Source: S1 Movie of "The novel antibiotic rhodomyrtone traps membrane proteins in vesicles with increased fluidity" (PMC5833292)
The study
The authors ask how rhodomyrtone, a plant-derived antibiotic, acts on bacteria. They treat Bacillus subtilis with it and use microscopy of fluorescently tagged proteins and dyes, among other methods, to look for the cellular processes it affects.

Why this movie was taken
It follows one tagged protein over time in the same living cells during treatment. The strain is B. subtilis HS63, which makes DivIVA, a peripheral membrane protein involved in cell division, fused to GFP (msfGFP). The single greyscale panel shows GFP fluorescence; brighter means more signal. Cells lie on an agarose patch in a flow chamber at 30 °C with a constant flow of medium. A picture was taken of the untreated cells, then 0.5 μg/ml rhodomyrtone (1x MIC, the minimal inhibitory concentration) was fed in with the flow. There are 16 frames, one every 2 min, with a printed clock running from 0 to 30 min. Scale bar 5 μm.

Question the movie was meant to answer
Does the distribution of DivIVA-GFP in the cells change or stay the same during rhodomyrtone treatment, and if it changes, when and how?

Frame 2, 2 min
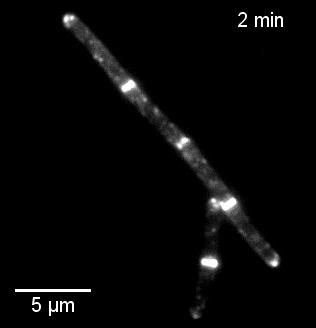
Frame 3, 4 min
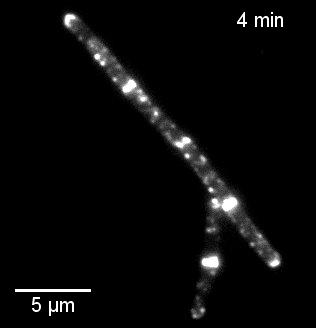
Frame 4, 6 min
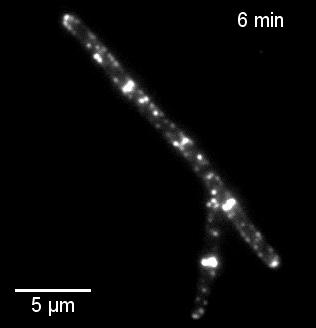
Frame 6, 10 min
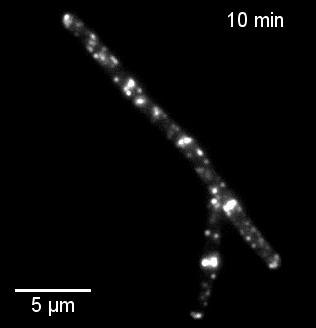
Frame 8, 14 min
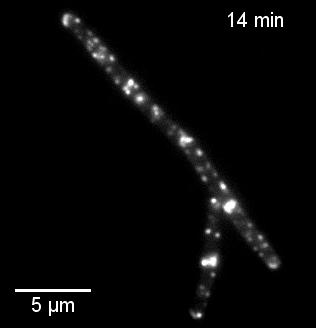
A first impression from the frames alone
A mid-cell site captures DivIVA from the first treated frame and becomes a lasting facing pair, never a band. Seen: a weak focus lies near the cell's middle at 2 min, a short transverse bar at 4 min, one spot at 6 min and two facing spots by 8 min. The pair keeps its place to 30 min. The notes date the pair as distinct at 10 min, but the close-ups suggest the site was active much earlier. Inference: an existing but invisible site, such as an early FtsZ ring or DNA-poor membrane, may have biased where the drug-induced cluster formed. The pair could be a ring seen edge-on that stalls before it fills in.

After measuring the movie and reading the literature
Drug-scattered DivIVA spots may favour mid-cell
During treatment with a membrane-disrupting antibiotic, one bacterial cell built a lasting pair of DivIVA spots on opposite sides of its middle, and all six cells in this one movie kept some spot near their middles, but the movie cannot show whether a hidden division site put them there.

What cannot be tested comes first: no FtsZ, DNA or membrane label, z-stack or second movie exists, so why DivIVA settles at mid-cell is inference, and the count is six cells in one field.

DivIVA is a membrane protein that gathers at poles and septa. Rhodomyrtone scatters it into foci within two minutes, as the authors report. Does one lasting pair of foci mark a hidden division site?

The pair is real in its one cell. A focus appears near the middle at 2 min, two merged foci at 4 min, a mainly single focus on the other side at 6 min, and two spots from 8 min. From 10 to 30 min they stay 0.62-0.68 µm apart and within 0.26 µm of the midpoint. Nothing is raised there before treatment, and no filled band forms. The early history is less tidy than claimed: signal crosses the cell's width, so one continuously captured focus is not shown, and the 'bar' is partial.

Is mid-cell special? In the 10-30 min average 6 of 6 cells have a focus within 2 px of their middles. Leaving out the cell that prompted the question, the five others give P about 0.001 against uniform placement and 0.0095 when their own focus spacings are shuffled. No other fraction of cell length stands out. Four of six cells have a facing pair near the middle.

Much speaks for caution. The bias weakens to a median P of 0.017 when cell ends move by up to 3 px, is 0.06-0.12 for the brightest foci only, and is not significant in the early single frames or the 10-16 min mean. The mid focus is brightest in only 2 of 6 cells; frame-by-frame occupancy in others is often near chance; and 2 of 6 cells already had a mid-cell peak before drug. Facing pairs overall are not in excess (P=0.12).

The likeliest account is that some dispersed clusters settle at mid-cell. A surviving Z-ring could cause this: FtsZ stays in place at inhibitory rhodomyrtone, and DivIVA joins well after FtsZ. DNA-free membrane or lipids would predict the same. Chance or a division ring arrested by the drug remain open. The reporter is an ectopic xylose-induced copy, so foci may reflect its level.

The paper shows the scattering; its Fig 2, Figs 4 and 7 and the two supplementary figures opened do not score position. What remains new is the mid-cell bias in one field: a modest, unproven case of known recruitment.

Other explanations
1. Chance neighbours among many foci, about 30%. For: about 15% of such cells would have a facing pair by chance; 7 pairs in all against 4.2 expected, P=0.12; 0.2 µm skew and side-switching before 8 min. Against: mid-cell bias in the other five cells, P 0.001-0.012 under three nulls.
2. Ordinary late-divisome arrival of DivIVA at a maturing Z-ring, arrested by the drug, about 20%. For: DivIVA normally joins mid-cell well after FtsZ (abstract in S1 Table); two of six cells have a mid-cell peak at 0 min; existing septa become two blobs under the drug. Against: no signal excess at 0 min in the target cell, a mainly one-sided focus at 6 min, no bridging band.
3. Focus, gain or bleaching artefact, about 5%. The 4 min frame has raised background, but the pair holds for 11 frames.

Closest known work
Nearest: PMC5833292 (source, opened): the same movie; fast, persistent DivIVA foci. Left as new: positional bias of foci to mid-cell in 6 of 6 cells of one field, and the pair in one cell.
PMC5292029 (opened): FtsZ localization unaffected by rhodomyrtone at inhibitory concentrations, disturbed only at 2x MIC for 1 h or 4x MIC for 30 min; DivIVA foci are not followed.
PMC3927310 (opened): DivIVA moves from old poles to nascent septa within minutes in untreated cells; same destination, no drug.
PMC8348161 (opened): C. difficile DivIVA prefers and clusters cardiolipin membranes in vitro; no mid-cell test.
PMC7078482 (opened): timing of mid-cell Z-rings in B. subtilis; no drug or DivIVA foci.
The two-step divisome study was seen only as an abstract inside S1 Table.

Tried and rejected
Pre-existing DivIVA band at the target site at 0 min: not found, while the same profiles show septa and poles. Filled ring edge-on: 3-10 grey levels left over a two-spot model. Excess of facing pairs over all cells: not significant, P=0.12. Early bias: P=0.055 in the 2-8 min mean, single frames 0.08-0.37. 10-16 min mean: P=0.08. Bright foci only: P 0.06-0.12. Quarter positions: P about 0.3-0.4. Mid focus as the dominant one: only 2 of 6 cells. Regular spacing as the whole cause of the bias: not supported (gap-shuffle P 0.004-0.012). Many windows and thresholds were tried, so all P values are exploratory.

